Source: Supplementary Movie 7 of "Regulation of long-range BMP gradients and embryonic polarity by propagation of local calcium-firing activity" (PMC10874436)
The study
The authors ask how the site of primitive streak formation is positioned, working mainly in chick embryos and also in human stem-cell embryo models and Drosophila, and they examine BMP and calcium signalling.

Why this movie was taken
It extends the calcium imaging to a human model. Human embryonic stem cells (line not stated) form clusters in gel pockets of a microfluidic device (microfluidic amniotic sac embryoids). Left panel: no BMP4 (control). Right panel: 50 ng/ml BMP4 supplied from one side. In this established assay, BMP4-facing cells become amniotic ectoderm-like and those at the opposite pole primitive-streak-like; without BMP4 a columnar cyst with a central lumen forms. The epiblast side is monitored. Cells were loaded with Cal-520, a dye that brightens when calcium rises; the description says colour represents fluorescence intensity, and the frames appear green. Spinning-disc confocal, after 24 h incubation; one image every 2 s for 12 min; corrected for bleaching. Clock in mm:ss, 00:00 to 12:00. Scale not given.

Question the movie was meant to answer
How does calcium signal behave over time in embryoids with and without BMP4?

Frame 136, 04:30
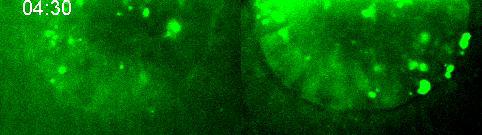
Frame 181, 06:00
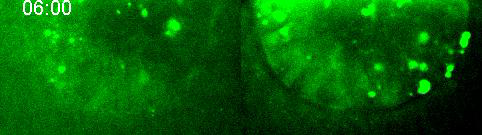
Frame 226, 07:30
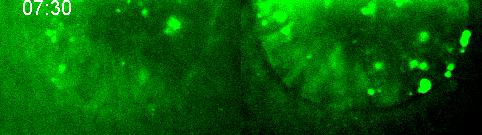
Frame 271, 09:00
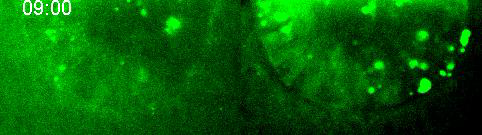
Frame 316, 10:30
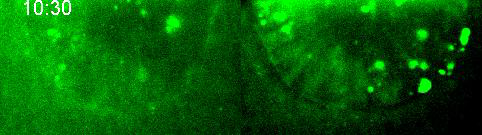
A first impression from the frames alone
One cell or small cell group fires repeatedly, with large flares just over two minutes apart. Cal-520 in the wedge rises and falls in the same outline at about 05:16, 07:24 and 09:42, with weaker repeats near 05:48 and 06:08. A slow depth change or debris would not easily return in the same shape. Seconds-long rise and tens-of-seconds decay fit store release followed by pumping. The slow recurrence could reflect store refilling or IP3 receptor recovery, which is inference. The background does not say that single cells in the streak-like pole pulse on this scale. Three large flares are too few to establish a period.

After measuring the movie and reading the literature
One human embryoid patch repeatedly flares with calcium
In one BMP4-treated human embryo model, one elongated patch, possibly a single cell, flared with a calcium dye at least five times in under five minutes, but at irregular intervals (20 to 136 s) rather than every two minutes, and calcium firing of this kind is already reported by the source paper.

What cannot be tested comes first. There is one BMP4-treated embryoid, one dye, no membrane marker, no scale and no drug. Whether the patch is one cell, and where its calcium comes from, are untested.

The flares themselves are real. One elongated patch brightens at 05:14, 05:48, 06:08, 07:24 and 09:42. Its outline returns: maps correlate with 07:24 at 0.63-0.90 against 0.06 for a quiet interval, and its shape is found at z of 6.8 or more in the four other events. The two largest rise 20% above their pre-flare level, and all five last 8-21 s at half height. Nearby sharpness does not follow them (r=-0.02), under 1% of surrounding epithelium brightens, and debris follows weakly at most (|r|<=0.27). Calcium transients in a cell-shaped patch are the best reading. A slight left lean in the three weak flares and a lobe at the base leave two or three cells possible.

The two-minute timing does not hold. 09:42 is comparable with the 05:48 and 06:08 repeats, so only two flares are large. Five flares give intervals of 34, 20, 76 and 136 s, CV 0.78. A probable sixth at 06:58 (z=3.9) makes them more irregular, CV 0.90. The equal spacing of three chosen peaks is post hoc. No clear flare precedes 05:00.

Other BMP4-panel patches flare at their own times. With debris excluded, 16 of 65 tiles there have an event against 0 of 151 in the control, where a flare like 07:24 would have been found in all 151. Flares of 6% would mostly be missed, so weak control activity is not excluded. The panels also seem to have been bleach-corrected together (r=-0.98), so slow trends in either should not be read as biology.

A neighbouring patch rises 9-25 s before three of five flares, but three of its six firings have no follower and p=0.064 overall. This is a lead only.

The source paper reports activity in this movie, without traces or rates in the parts read, and plots about 5 mHz per cell in chick. A minority of spots re-fire in all three chick movies opened. Irregular spontaneous transients are known in another human stem cell type. What remains new is small: the measured re-firing of one patch in one human embryoid.

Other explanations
1. Focus or sample motion (about 3%): sharpness outside the patch r=-0.12 to 0.15, debris |r|<=0.27. Adverse value: sharpness r=0.61 in a check, but that region contained the patch itself; it vanished (-0.02) when the patch was excluded.
2. Bleach-correction or display artefact (about 2% for flares): total brightness is nearly constant (CV 0.5%) while left rises 12.7% and right falls 26.5%, r=-0.98, so the correction was probably applied to the joined image (inference). This distorts slow trends but cannot make a local spindle-shaped flare.
3. Two-minute pacemaker (about 5%): fits three chosen peaks of five; the remaining intervals do not fit.
4. Triggering by a neighbour (about 20%, compatible with the best explanation): a patch at (320,34), at least 12 px away, half-rises 21, 9 and 25 s before 05:14, 07:24 and 09:42. Against: only 3 of 6 neighbour firings are followed and 3 of 5 patch flares are preceded; circular-shift p=0.064 for all five, 0.019 only for the three chosen, with a post hoc window.
5. Two or three overlapping cells (about 30%): width, base lobe and left lean above; no scale.
6. Mitotic or damaged cell (about 10%, compatible with the best explanation): no marker; untested.

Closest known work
Nearest: PMC10874436, the source paper (opened, passages). Same: this movie, BMP4-dependent calcium activity, and repeated oscillation of single chick cells at about 5 mHz (5 flares in 12 min here = 6.9 mHz; one patch, so not a rate comparison). Left as new: only that one human patch re-fires, with measured outline, durations and intervals.
PMC5671755 (opened, passages): spontaneous transients variable in frequency and size in human midbrain-derived stem cells, fewer in thapsigargin or calcium-free medium. Same kind of event, different cells; store dependence here only by analogy.
PMC5547056 (opened, passages): original PASE model; no calcium imaging in the passages returned.
PMC8918804 (not opened, listing only): intermittent ERK pulses in mouse ES cells, a different signal.
Searches listed no other calcium recording in a human amniotic sac or gastruloid model; openly licensed titles and abstracts only.

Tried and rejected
Two-minute period: not supported with five or six events. Wave along the patch: half-rise differs by no more than about 2 s with no consistent direction at 2 s sampling in the two large flares; 09:42 too weak to read. Focus, drift or debris as cause: rejected. Bleach correction as cause of flares: rejected.
First panel count (2/238 left, 40/163 right tiles) was inflated by tiles beside moving debris; replaced by the debris-excluded count 0/151 against 16/65, with the 07:24 waveform recovered in 151/151 left and 64/65 right clean tiles. Tiles are not cells, and one flare covers several tiles. Sensitivity to weak flares is poor: in a check injections at dF/F 0.10 were found in 119/238 and at 0.06 in 18/238 left tiles, so flares like 05:48, 06:08 and 09:42 could be missed in the control. The control is also hazier, which would shrink real flares further.
Chick and human rates not compared: my chick detector gives 0.9-1.6 mHz, well under the paper's about 5 mHz, so it misses events.

